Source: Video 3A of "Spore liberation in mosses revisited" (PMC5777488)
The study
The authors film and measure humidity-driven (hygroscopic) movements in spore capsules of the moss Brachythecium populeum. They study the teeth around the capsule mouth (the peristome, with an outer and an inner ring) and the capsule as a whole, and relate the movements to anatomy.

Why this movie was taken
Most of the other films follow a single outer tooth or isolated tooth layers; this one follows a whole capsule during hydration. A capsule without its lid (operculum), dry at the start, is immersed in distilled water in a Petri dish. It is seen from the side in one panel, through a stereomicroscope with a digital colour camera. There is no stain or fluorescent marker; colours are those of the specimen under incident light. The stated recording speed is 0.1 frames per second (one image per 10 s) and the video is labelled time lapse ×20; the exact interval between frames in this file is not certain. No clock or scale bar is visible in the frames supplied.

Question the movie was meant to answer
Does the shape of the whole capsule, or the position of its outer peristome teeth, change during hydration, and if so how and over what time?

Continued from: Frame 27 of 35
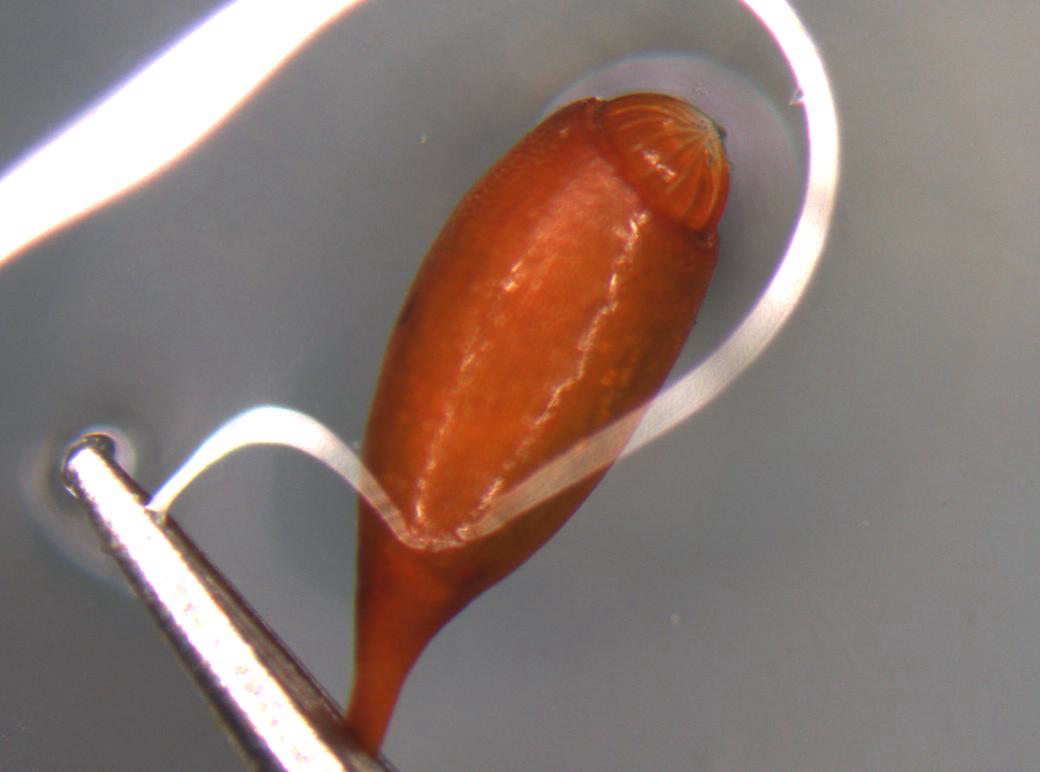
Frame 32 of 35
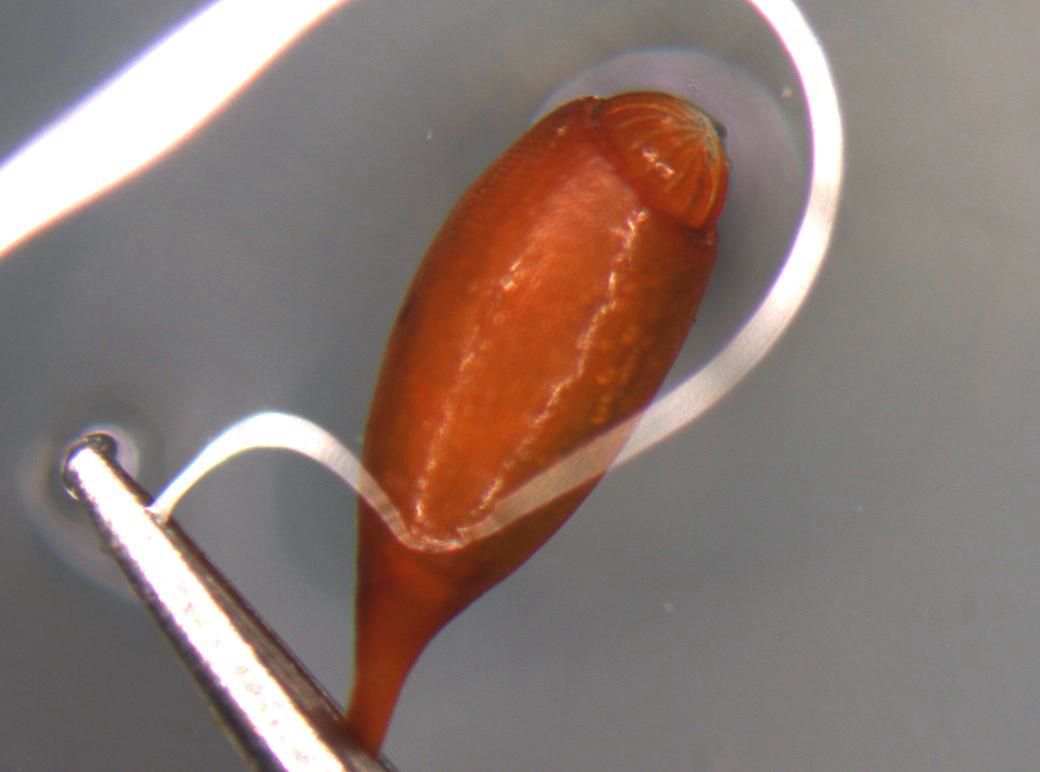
The capsule's movement has all but stopped, so its urn, neck and teeth have settled into their wet posture. The mouth end shifts by at most a fraction of a degree over five frames, and the width of neck and urn holds. The water-surface reflection keeps drifting while the capsule hardly follows, which makes surface pull a less likely main driver of the earlier swing, though a nearly balanced pull remains possible.

The inside of the urn is probably still changing. The pale spots along the concave flank have multiplied and extend toward the mouth, and several now show a bright rim around a duller centre. With the urn nearly still, a turn of the capsule cannot account for new ones. Gas bubbles explain them best: air trapped in the urn, or gas leaving solution, would collect into round bubbles under the wall as water enters. Greater translucency of the wall could help reveal them, and uneven tissue or spore clumps are not excluded.

The outer teeth remain the same closed dome, keeping the mouth shut.

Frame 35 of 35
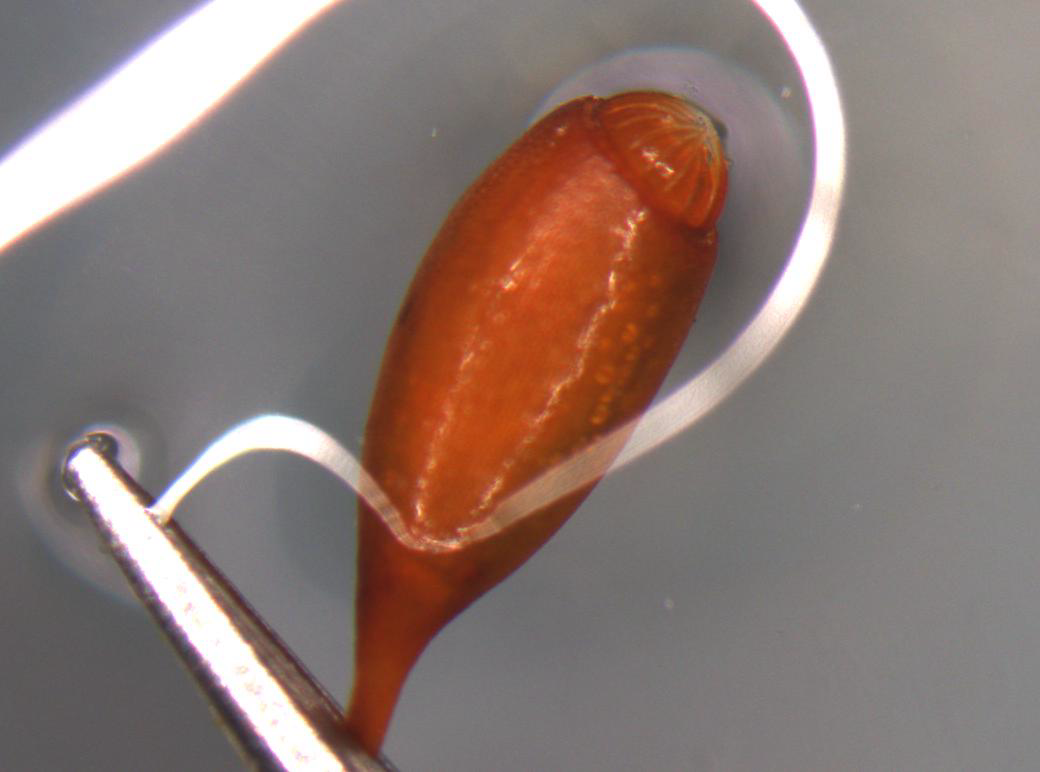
The capsule has reached its wet resting posture. Its urn, neck and closed teeth show no measurable movement over these last three frames, even though the water-surface reflection keeps drifting. The walls that drove the movement have probably taken up nearly all the water they can hold, so nothing remains to bend them while they stay immersed.

The pale spots along the concave flank are slightly brighter and more sharply defined, several as small rings, in an urn that is now still. A turn of the capsule cannot explain them, and gas bubbles inside the urn remain the likeliest identity, though this view cannot prove it.

Across the movie, then, teeth, urn and neck respond to water at three speeds. The teeth close within the first few frames. The urn refills fastest at first, convex flank before concave, and is nearly full by about frame 8. The capsule starts to swing upright during that refilling and continues, as its neck broadens on one side, to a plateau near frame 27. Whether drying reverses all this was not tested in this movie.

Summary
The capsule is passive: water swells dead or collapsed walls, and their layered, uneven structure turns swelling into bending. When dry (frame 1), the outer teeth projected with gaps between them, and the urn was narrow behind a flared rim. Just after wetting, by about frame 2, the teeth bent inward over the mouth, and by frame 4 they formed a closed, ribbed crown. The urn refilled next. Its mid-length width grew by about 60% in all, with roughly 60% of that gain reached by frame 4 and 90% by frame 8; the convex flank filled first and the concave flank later. The capsule began to swing upright at about frame 5, while the urn was still filling, and turned very roughly 15–18° in all. The swing ran at about 1.5° per frame over frames 6–10, about 1° in total over frames 22–27, and was not measurable over frames 32–35. The upper neck broadened on its concave side along with the swing. The teeth showed no reopening. If each frame equals one 10 s image, closure took about 30 s or less, most urn filling about 70 s and the swing nearly 4 minutes, but this interval is uncertain. In mosses with full peristomes, including two other Brachythecium species, teeth close as air moistens and open on drying (PMC6303758), which retains spores until dry air can carry them.

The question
Yes: both capsule shape and tooth position change. Frame 1 against frame 4 shows the teeth going from projecting to arched inward, and the urn becoming fuller. Frames 4 to 8 show the concave flank filling and the pinch behind the rim disappearing. Frames 6, 13 and 22 show the slower straightening, and frame 35 the plateau. The movie answers clearly whether change occurs and in what order. It answers only partly how and how fast. Tooth closure falls within one or two frames, the frame interval is uncertain, and no tissue layers are visible. The water surface also refracts the outline and could have pulled on the capsule, so girth and swing are approximate. This is one capsule, without a drying phase; a companion film of the same study shows a wet capsule drying in air, where the urn narrows, tilts back by about ten degrees and only then opens its teeth. That reversal without a surrounding water pool supports swelling of the wall as the main cause of the swing.

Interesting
1. The neck works like a slow, one-sided hinge. From frame 6 to about 27 its top widens by about 30%, nearly all on the concave side, and the notch beneath the urn opens into a smooth cone while the urn itself has almost stopped filling. Fairly sure of the shape change, moderately sure that it drives the swing; rotation or surface pull could contribute. Test: wet the neck alone, submerge capsules deeply, and section both sides to compare wall structure.

2. Wetting order is not simply run backward on drying. Here the teeth close before the urn refills. In the companion drying film the urn shrinks to about half its girth behind closed teeth while a drop of water swells at the mouth, and the teeth open late and abruptly. The shrinking urn probably squeezes water out through the closed peristome, so the mouth is cleared before it opens; evaporation then removes the drop. Order fairly certain from one capsule; the function is a guess. Test: weigh capsules during drying, dye the water inside, and count spores released before and after the teeth open.

3. Pale, rounded spots appear along the concave flank from about frame 25, after most movement has ended, and several become rings. Similar, clearer rings grow in the wet urn of the companion film, so they are probably gas bubbles inside the urn. Moderate confidence; spore clumps or uneven tissue remain possible. Test: use transmitted light, degassed water and emptied capsules.

